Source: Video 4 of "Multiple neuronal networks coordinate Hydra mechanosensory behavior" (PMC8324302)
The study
The authors hold Hydra vulgaris, a small freshwater cnidarian with a diffuse nerve net, in microfluidic chambers about 110 µm tall. They press on the body with an air-driven valve and image calcium in neurons or muscle, in whole animals and in animals with body parts removed, to study how the nervous system handles touch.

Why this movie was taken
It is the no-stimulus recording of a normal (uncut) animal, for comparison with touched and cut animals. The transgenic line expresses the calcium sensor GCaMP7b (EF1a promoter) in endodermal epitheliomuscular cells; it is shown in green, brighter when calcium rises. Widefield fluorescence, one panel. The dashed blue square is the measured region (the entire camera frame); its average fluorescence over time is the blue trace below. A grey vertical bar on the trace probably marks the current time. The label reads "No stim". Playback is about 100×; no clock or scale bar is visible in the frames supplied.

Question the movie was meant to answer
What does calcium in the epitheliomuscular cells do over time in a whole animal that is not being touched, and how does it relate to body movement?

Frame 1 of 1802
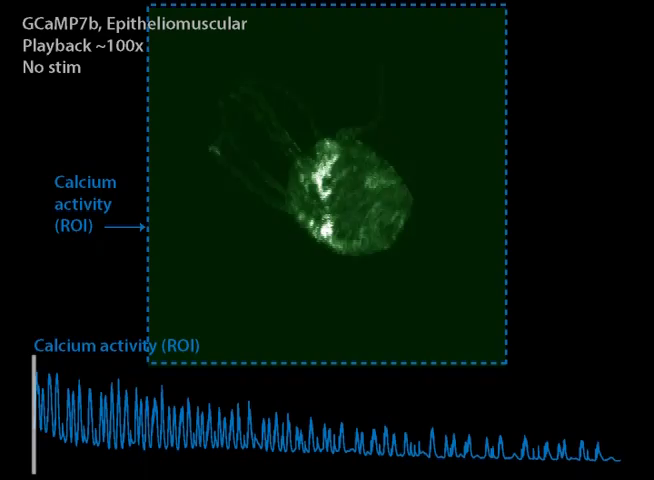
This Hydra is a two-layered tube of epithelial cells that are also its muscle, with tentacles ringing the mouth at one end and an adhesive foot at the other. The endodermal cells, which carry GCaMP7b here, have circular fibres that narrow the tube; the unlabelled ectoderm has lengthwise fibres that shorten it. In other work, contraction bursts driven by the nerve net raise calcium in both layers together, and the stronger lengthwise pull turns the animal into a ball. With no touch delivered, this recording asks how often the muscle activates by itself and whether the body moves with it.

The column is compact, but long, thin, faint tentacles reach out from the oral side, so the animal is probably between contractions. GCaMP7b is bright only in patches in the oral half and low across the rest of the body, and the current-time bar stands on the rise just before the first peak, so this is more likely local activity than a body-wide calcium rise. One frame cannot separate high calcium in the patches from more sensor or thicker, crowded tissue. The full trace already shows repeated spontaneous pulses that shrink and become sparser over a falling baseline; bleaching could contribute to the decline in size, but less readily to the wider spacing.

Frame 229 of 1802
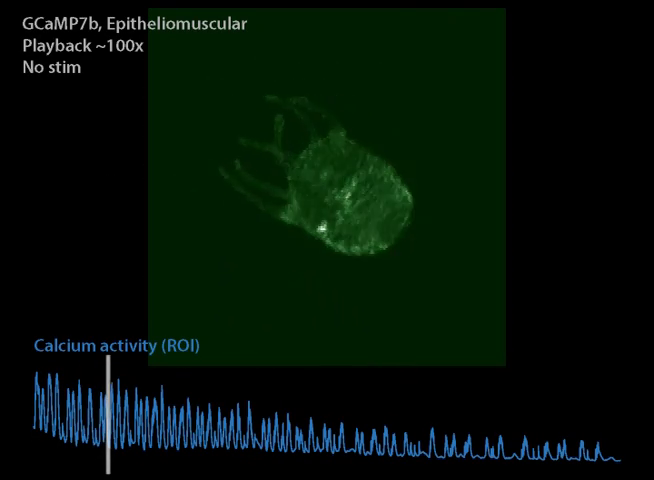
The endoderm is alternating between spontaneous calcium pulses and patchy local signals between them; about ten trace peaks have passed. In several pulses, such as those near frames 49, 141 and 173, GCaMP7b brightened across nearly the whole column while the tentacles shortened to stubs. Such synchrony fits contraction-burst activity, probably triggered by the nerve net and spread between coupled epithelial cells, though no neurons are imaged here.

Other pulses were uneven. Around frames 105–109 and 205–209 the foot end lit first and most intensely, on a slim column, and several tentacles were still long at the peak. A large calcium rise therefore does not always bring a full contraction; circular fibres near the foot may squeeze the tube before, or without, strong lengthwise shortening.

Between pulses the tentacles re-extended as the column dimmed, leaving patches and a bright band across its oral half. That band could be local circular-muscle activity or a thick endodermal fold. Now the band has mostly faded, signal is low and even, and the tentacles are lengthening again just after another pulse.

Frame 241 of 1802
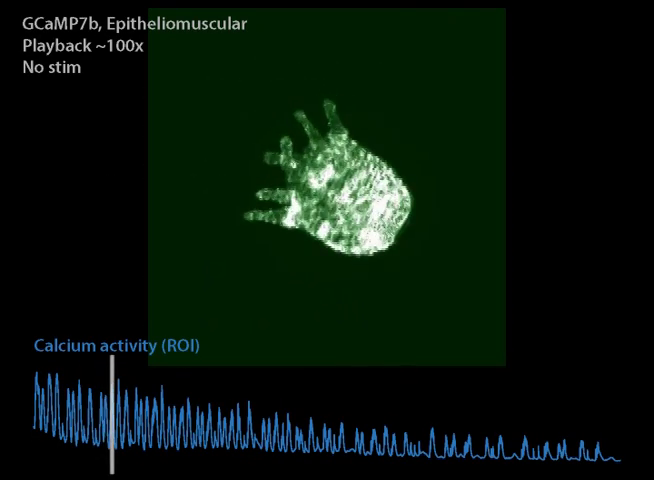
The endoderm has fired another body-wide calcium pulse, and the animal contracted with it. First the animal finished relaxing from the previous pulse: GCaMP7b dimmed further while the tentacles lengthened. Patches then brightened in the column, mainly in its aboral half, while the tentacles stayed long. Almost at once afterwards, the whole column lit up and every visible tentacle shortened to a stub. Signal is now slightly lower, but the tentacles have not re-extended, so calcium may be starting to fall before the muscle relaxes.

The column's outline changed only slightly while its signal more than doubled, so its brightening mostly reflects calcium rather than crowded tissue; in the tentacles, shortening also concentrates the sensor. The column was already compact, leaving little room to shorten. Tentacle shortening needs the unlabelled ectoderm's lengthwise fibres, so both layers were probably activated together. The early patches could be the pulse's beginning or separate local activity.

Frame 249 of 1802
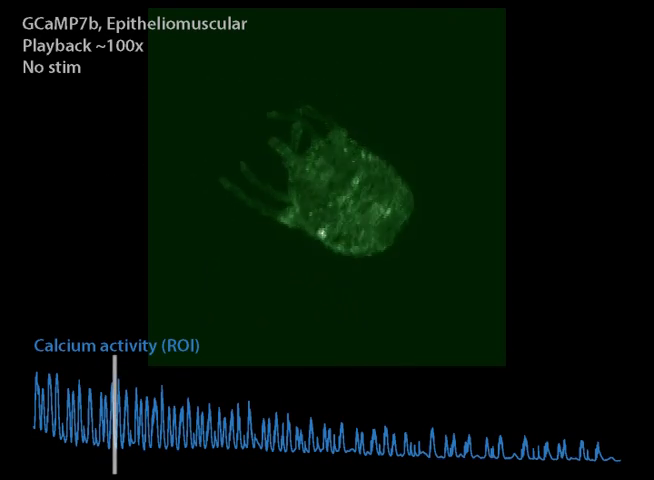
The endoderm is recovering from the pulse, and calcium falls before the body relaxes. GCaMP7b first dimmed across the column, most obviously in the strongly lit aboral half, while the tentacles were still stubby. Only afterwards did several tentacles lengthen into thin, faint processes, which supports the lag suggested earlier. Presumably the excitatory drive stops, pumps clear calcium from the cytosol, and tension decays more slowly as myosin is switched off. GCaMP7b's own decay should only delay the apparent calcium fall, so it would not create this order.

The tentacles re-extend with little endodermal signal, so elastic recoil of the mesoglea and pressure of the gut fluid may do much of the work once the ectoderm relaxes. Weak circular-muscle activity could be missed in such thin tissue. The column changes shape little. A small spot on its flank outlasts the pulse: either lingering local calcium or sensor-rich, folded tissue.

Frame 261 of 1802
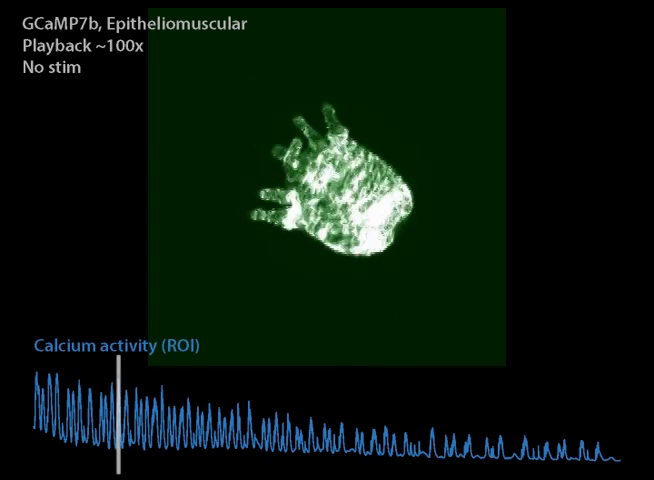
The endoderm has completed a quiet phase and fired another body-wide pulse, repeating the cycle of relaxation, local patches, then contraction. Calcium fell further while the tentacles kept lengthening. Patches then lit in the oral half and mid-column with the tentacles still long, before GCaMP7b rose across the whole animal and every visible tentacle shortened to a thick stub.

Patches have now preceded two pulses, but in different places: mainly aboral before, mainly oral and mid-column here. The aboral end was dim beforehand, yet is now brightest. A wave spreading steadily from the patches is therefore not obvious; nerve-net drive recruiting coupled cells throughout the body fits better, with patches perhaps reflecting rising excitability. That end was no brighter than its surroundings at rest, so extra sensor alone cannot explain its glow; a larger calcium rise or contraction-thickened tissue could, though saturation hides the true peak. The flank spot persisted between pulses, favouring sensor-rich or folded tissue.

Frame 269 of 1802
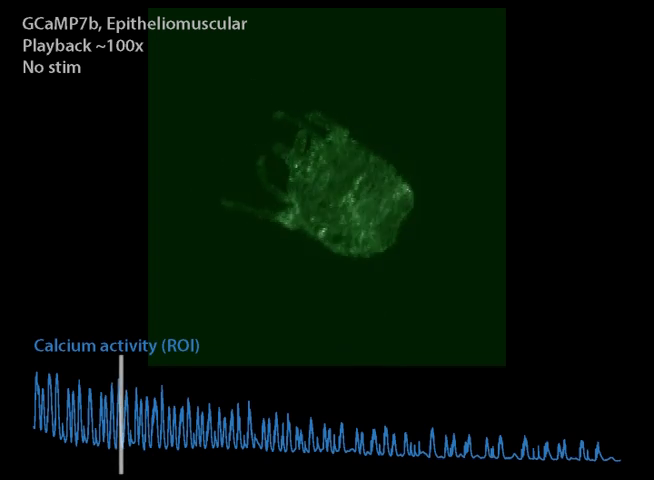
The endoderm has left the pulse and relaxed, again with calcium falling first. GCaMP7b dimmed strongly across the column while the tentacles stayed stubby; several then lengthened, the longest beside the still-glowing tentacle bases. A second recovery in the same order makes the lag between calcium clearance and loss of tension more convincing. The tentacles extend unequally, so each probably relaxes and refills with gut fluid somewhat independently, although the pulse shortened them together.

The aboral glow lost much of its brightness before the body outline changed noticeably, and that end is now mostly as dim as its surroundings. This favours a larger calcium rise there over contraction-thickened tissue, the alternative left open earlier. Weak patches remain mid-column and at one aboral corner. They could be slowly clearing calcium or local activity ahead of another pulse, since the trace soon rises again. The flank spot persists once more, still fitting sensor-rich or folded tissue.

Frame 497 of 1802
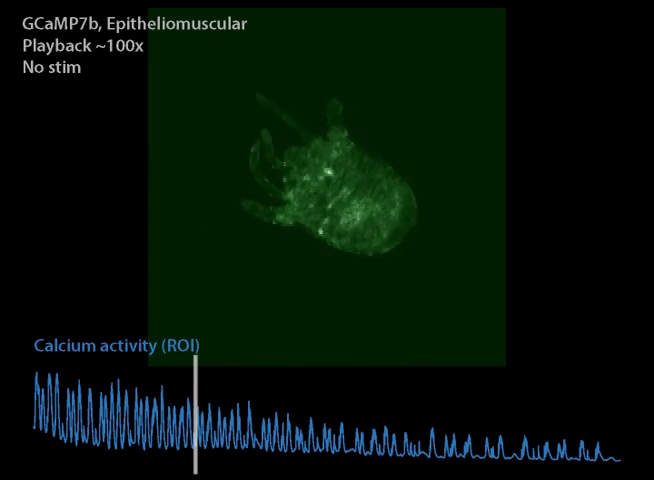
The endoderm keeps firing spontaneously, with ten trace peaks in this interval and no clear slowing yet. Peaks are getting smaller while the baseline between them stays nearly level. Bleaching may contribute, but it should also dim the resting animal, so weaker calcium rises are possible; camera background could mask that resting loss.

The pulses differ in strength of contraction. In some the whole column glowed with the tentacles stubby. In others, near frames 317, 329 and 417, the column lit just as widely, most intensely at the foot, yet several tentacles shortened only partly and then lengthened again. Endodermal calcium and lengthwise shortening are thus only loosely scaled, presumably because the unlabelled ectoderm was driven less. Now calcium is low again and the tentacles are re-extending unequally.

In one quiet phase a small ring of cells lit in the aboral half as the pulse faded and persisted in place for about 16 frames, widening only a little; it could be a slow local wave or a fold. A broad patch then glowed around it on a slimming column with the tentacles long, and grew into the next pulse. The flank spot varies in brightness, weakening the earlier idea of fixed sensor-rich tissue.

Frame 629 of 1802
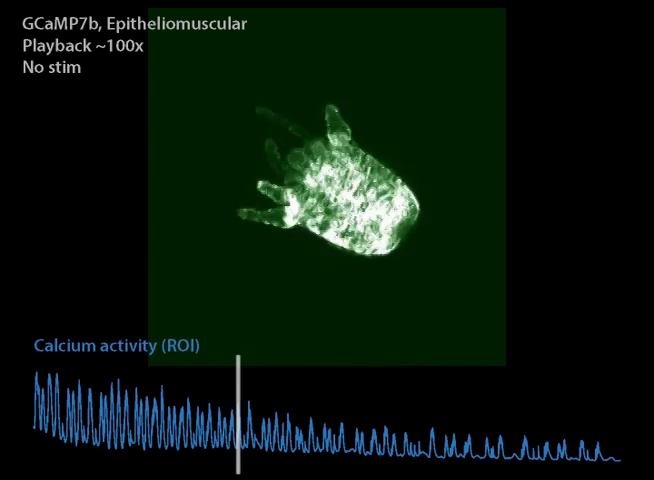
The endoderm keeps its steady rhythm of spontaneous pulses, with seven large trace peaks in this interval and no slowing. Between two of them GCaMP7b was low and the tentacles re-extended unequally. One pulse began near the foot: a patch lit there while the column was slim and long and the tentacles extended, then the whole column glowed as it shortened, with the foot by far the brightest (frames 569–573). Circular fibres may have squeezed first, before lengthwise shortening took over. Later, patches lit in the oral half and along one flank while several tentacles were long. Now nearly the whole column glows and most tentacles are short, though one remains fairly long and faint, so recruitment or shortening is uneven.

The foot end tends to be rounded when calcium is low but flattened or slightly indented in pulses, including this one, in which the column shortened by nearly a fifth and broadened a little. Ectodermal lengthwise fibres probably draw the foot region in.

At high calcium the endoderm shows streaks running across the body axis, matching its circular fibres, although folds could add to them. The same cluster of tentacle bases glows strongly in more than one pulse, suggesting a lasting regional difference in response, sensor or tissue thickness.

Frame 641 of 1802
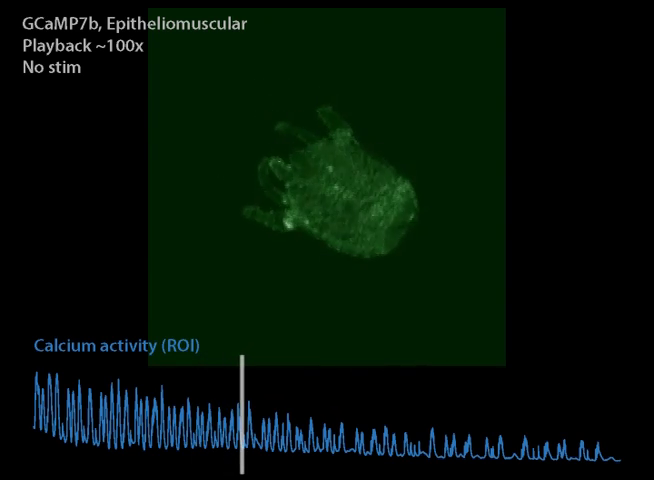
The endoderm has come off the pulse, and the muscle again lags calcium, this time at the start of contraction as well. While GCaMP7b was already falling across the column, the one long, faint tentacle shortened to a stub and brightened. That tentacle was late rather than spared, so the unevenness noted earlier was at least partly timing. The drive may reach it later, or its thin tissue may build tension more slowly; its brightening could be calcium, or sensor concentrated by shortening.

Calcium fell steeply at first and then more slowly, presumably as pumps cleared it. The flattened foot region rounds out as signal fades, and one tentacle near the mouth has become a thin arc while the others stay short, so relaxation is only beginning. The streaks fade with calcium, as circular-fibre activity would predict, though faint traces persist. The bright tentacle base also outlasts the pulse, favouring more sensor, thicker tissue or slow local clearance. The trace soon rises again, giving little time for full re-extension.

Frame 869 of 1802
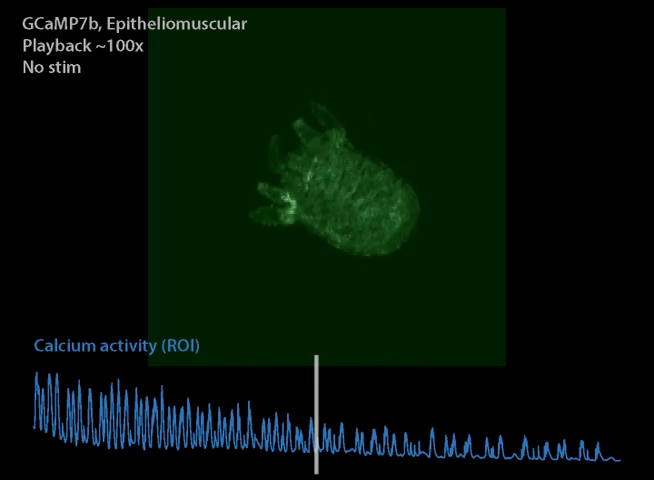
The endoderm keeps pulsing, but the rhythm is beginning to slow: eight large trace peaks, plus smaller ones, against ten in the equally long stretch from frame 269 to 497. Weaker or rarer drive from the nerve net, or fatigue of the muscle, could explain this; bleaching alone would not space the pulses out.

Soon after one large peak, calcium surged locally at the oral end. The tentacle bases, one swollen, stubby tentacle and adjoining column became far brighter than the rest. Over about 20 frames (681–701) the bright zone moved from the bases into the middle of the oral column, and as it faded a patch appeared near the foot, while the column slimmed and tentacles lengthened. A slow wave through coupled cells fits the oral part; the foot patch may be a second focus. That patch then grew into a pulse that shortened the animal. Such a large, reversible, moving change favours real calcium activity over simply more sensor or thicker tissue.

Later pulses repeated the sequence: the column glowed with stubby tentacles, dimmed before they lengthened, and then brightened again. Now the column is fairly dim, the tentacles are partly and unequally extended, and their bases glow.

The foot end was rounded during the oral surge but angular at times when calcium was low, so its shape does not reliably report pulses.

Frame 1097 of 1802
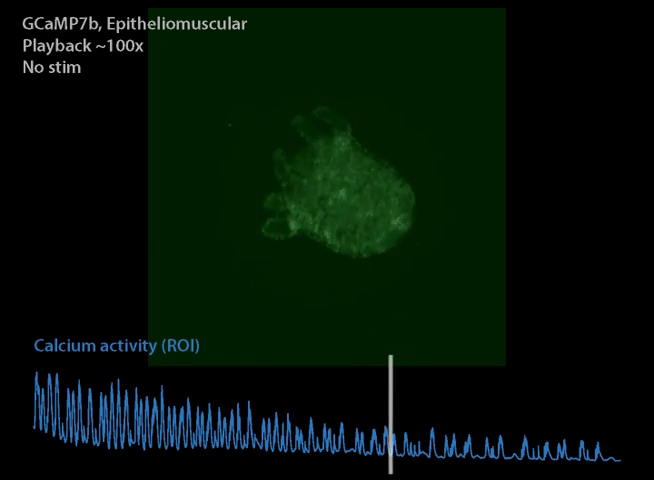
The endoderm keeps pulsing at a slower rate, with about seven clear peaks, against ten in the equally long stretch from frame 269 to 497. Early on, calcium rose in a patch near the foot and then over most of the column while the column was long and slim and several tentacles extended; it shortened only afterwards (frames 885–897). Endodermal circular fibres may have been squeezing the tube before ectodermal shortening took over. A later body-wide pulse made the column glow strongly with most tentacles short, though one thin tentacle shortened last.

In the quiet phase after it, one tentacle base brightened steadily, stayed intense through the next, foot-led pulse, and faded only as the tentacles lengthened again. This is the second strong local surge in that region, so real calcium activity there seems likely; it might briefly narrow the base. The flare outlasted a body-wide rise, so it is at least partly independent of the drive to the column.

Later the column became broader and rounder. Now calcium is low but the body remains compact and the tentacles stubby, just after another trace peak, so tension again probably outlasts calcium.

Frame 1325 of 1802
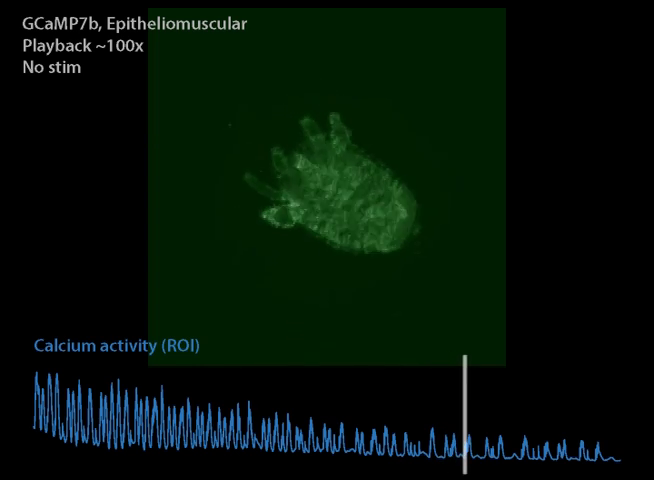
The endoderm now pulses less often but can still recruit the whole column, with six clear trace peaks before the rise now under way. Almost at once a pulse led by the foot and one tentacle base re-contracted the round body; only after it faded did the column slim and the tentacles lengthen, supporting the earlier reading that tension outlasts calcium.

Small groups of cells lit separately: in the aboral half, at tentacle bases, in single tentacles and near the mouth, often shortly before trace peaks. Their changing positions argue against a fixed endodermal pacemaker. One aboral patch became, within about four frames, a glow over the whole column while it was still slim; broadening and shortening followed. Calcium therefore led shortening there, and circular fibres may have acted first. A weaker rise, strongest in the oral half, brought little shortening.

A later pulse lit almost the entire column, with strong streaks across its axis and short, thick tentacles. Spread between cells therefore still works, so the slowing more likely reflects rarer drive than failed coupling, though fatigue is not excluded. Now GCaMP7b is moderate across the column and the tentacles are only partly extended; the trace places this near another peak, probably on its rise.

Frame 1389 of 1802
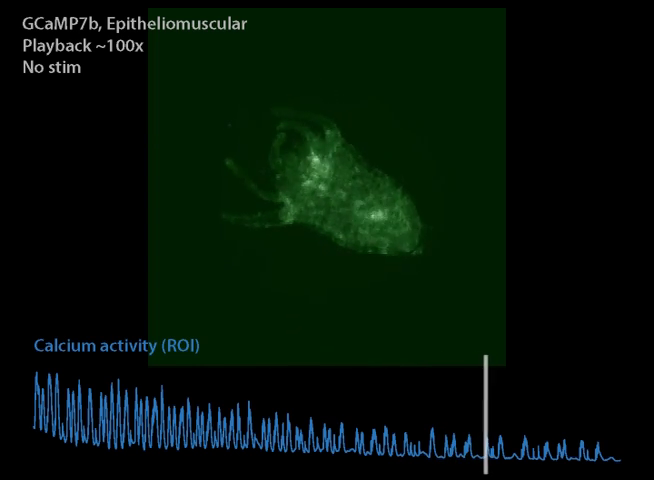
The endoderm has run one full cycle and is now locally active again. The rise suspected in the last note became a body-wide pulse: GCaMP7b rose in two steps over the whole column, most intensely in the foot region from the first, as the column shortened and broadened. Most tentacles became stubs, but one stayed long and thin and shortened only once column calcium was already at its peak. This second late tentacle fits delayed drive or slower tension build-up, not exemption from the contraction.

Calcium then dropped quickly while the body stayed compact. The column lengthened and slimmed and the tentacles extended only later, at low signal, so recoil probably did much of the early work. One tentacle base flared briefly while its tentacle was already lengthening, so local endodermal calcium does not always mean shortening.

Now separate patches glow in the oral and aboral halves, with the column slimmest and tentacles long. Circular fibres there may add squeeze, but narrowing began before the patches. The trace is near another rise, so they could be a pulse's start or stay local.

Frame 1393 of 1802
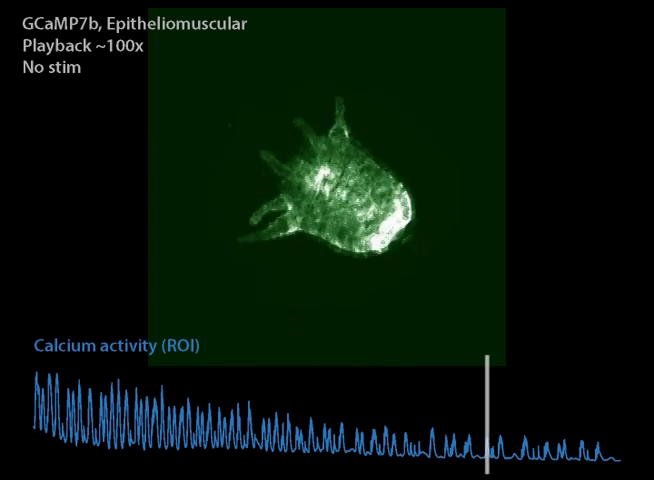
The endoderm has gone from local activity to another body-wide pulse, with contraction of the animal. GCaMP7b rose rapidly across the column as it shortened and broadened and the tentacles became shorter and thicker, then pattern and shape held almost steady. Calcium and shortening rose too closely together to order here.

The oral patch intensified roughly in place, but the aboral patch gave way to a much brighter band at the foot end. The patches therefore came just before this pulse, though nothing shows a wave spreading from them; body-wide drive remains the better fit. In other work, neurons near the foot fire with contractions, so stronger drive there could explain the repeated glow; tissue bunching during shortening may add to it.

Several tentacle bases are now wide, and one shows bright walls around a dim centre. The shortening column has probably pushed gut fluid into them. The tentacles are not yet stubs, so shortening is incomplete.

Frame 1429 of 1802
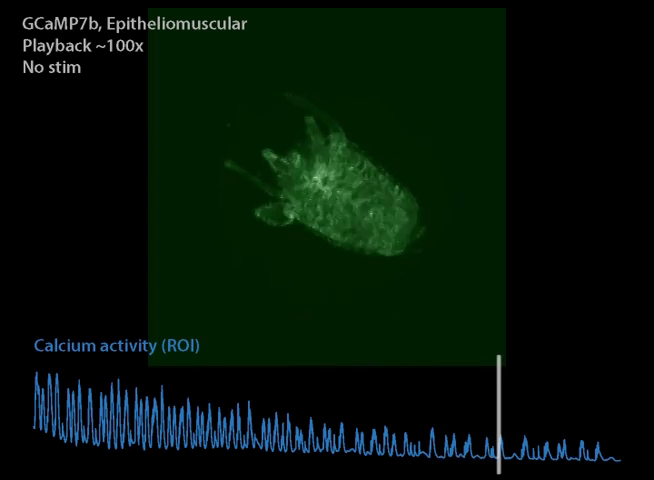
The endoderm has ended one pulse, recovered and begun another rise. GCaMP7b dropped quickly across the column while the body was still broad; the column then lengthened and slimmed more gradually at low signal, again with tension outlasting calcium. One swollen tentacle became a thick stub, but most shortened only partly before re-extending, so this pulse seems to have driven incomplete shortening, perhaps because the drive was brief or weak.

The intense foot band disappeared before the column's shape changed much, so most of that glow was calcium rather than the bunched tissue allowed for in the last note. Faint foot patches came and went during recovery without an obvious contraction.

Now calcium is rising moderately over most of the column, strongest near the tentacle bases, while the foot is not especially bright. The leading region therefore differs between pulses, weighing further against a fixed endodermal starting point. The column remains slim, but some tentacles are short and brighter while others are long and faint, probably reflecting uneven activation as contraction begins.

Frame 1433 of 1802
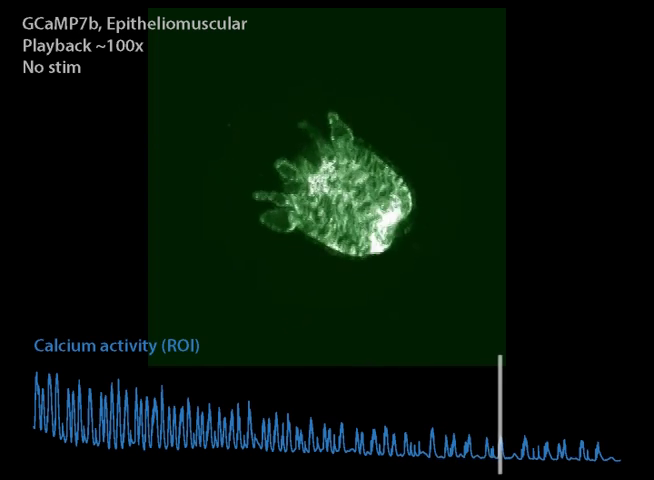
The endoderm has turned its moderate rise into a full body-wide pulse, and the animal contracted with it. GCaMP7b jumped across the whole column in the first half of the interval as the column shortened and broadened and the long tentacles pulled in; signal and shape then nearly held, so drive and calcium clearance may be roughly balanced near the peak.

The tentacle-base patch that led the rise brightened in place, while the foot, unremarkable beforehand, became the brightest region. A jump to the opposite end without a visible front again favours body-wide nerve-net drive with a strong response at the foot, although a wave faster than the frame interval could be missed. Streaks across the axis sharpened, as expected if circular fibres are active while ectodermal shortening dominates.

More tentacles now have bright walls around a dim, widened lumen, supporting displaced gut fluid. One was already swollen before the column shortened, so local relaxation or fluid left from the last pulse may contribute. Another remains faint and only partly shortened.

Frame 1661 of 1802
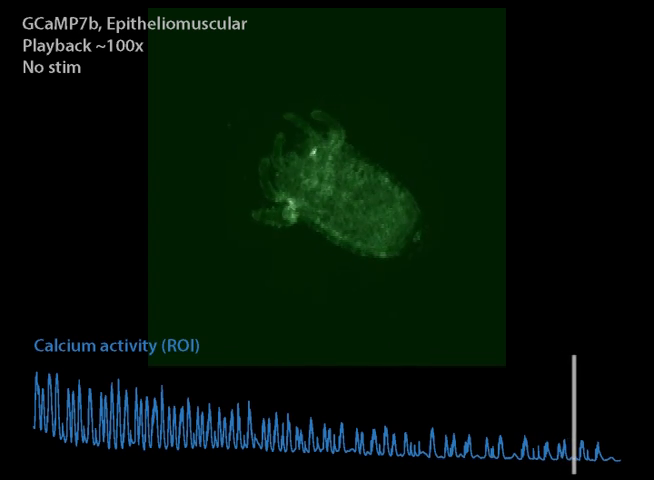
The endoderm keeps firing at its late, sparse rate, with four more large trace peaks and several small ones. After the last pulse GCaMP7b fell and the column slimmed as most tentacles lengthened. The next body-wide pulse shortened the animal, again with the foot brightest. In the one after it the foot also rose most but dimmed sooner, leaving calcium strongest at the tentacle bases and oral half while the column stayed rounded and the tentacles short; regions therefore clear calcium at different rates, and tension outlasted the foot's signal. A third began with an intense foot glow on a slim column with several tentacles long, and shortening followed.

Near the end, several tentacles shortened and swelled one after another, some with brighter walls, while the column stayed dim and slim. Tentacles can thus contract without a body-wide pulse, probably through local drive.

One tentacle base glows through most of the quiet phases. Its tentacle was long at some of these times and short and swollen at others, including now, so the glow does not simply track length; active circular fibres, sensor-rich cells or crowded tissue could each contribute. The trace is just before another rise, so the glow may accompany renewed local activity.

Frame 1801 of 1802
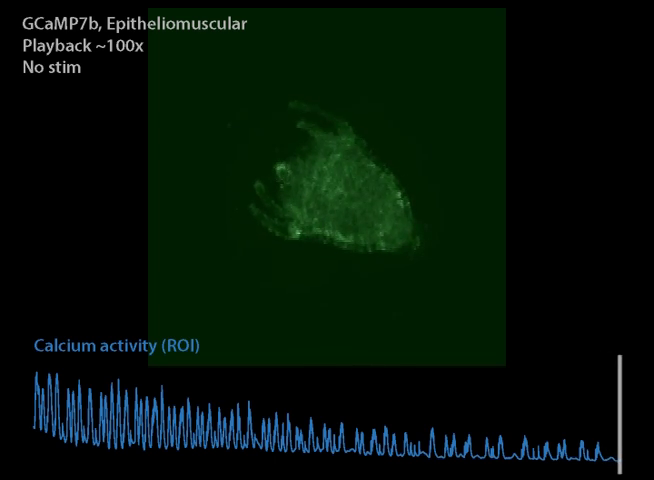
The endoderm fires its last body-wide pulses, then shows a strong local signal that stays at the oral end. The tentacle-base glow came before a pulse in which GCaMP7b lit the whole column, most strongly at the foot, as the animal shortened and broadened. Calcium then fell while the column stayed round, so tension again outlasted it. As the slimmed column approached the last large trace peak, patches rose mainly in its oral half. At that peak the tentacle bases were far brighter than mid-column, yet the animal rounded up fully, so uneven endodermal calcium can accompany a whole-body contraction; the unlabelled ectoderm probably supplied the pull.

Later, a glow at one tentacle base extended into a band across the axis at the tentacle ring over about 15 frames, while the rest stayed dim, with only a small bump in the trace and no rounding like that of a pulse. Circular fibres there are probably active locally, recruited from cell to cell without the nerve net's body-wide drive. The animal ends dim, with tentacles partly extended.

Untouched, then, the muscle pulses by itself and the body contracts with the large pulses, increasingly rarely; local signals often leave the body unmoved.

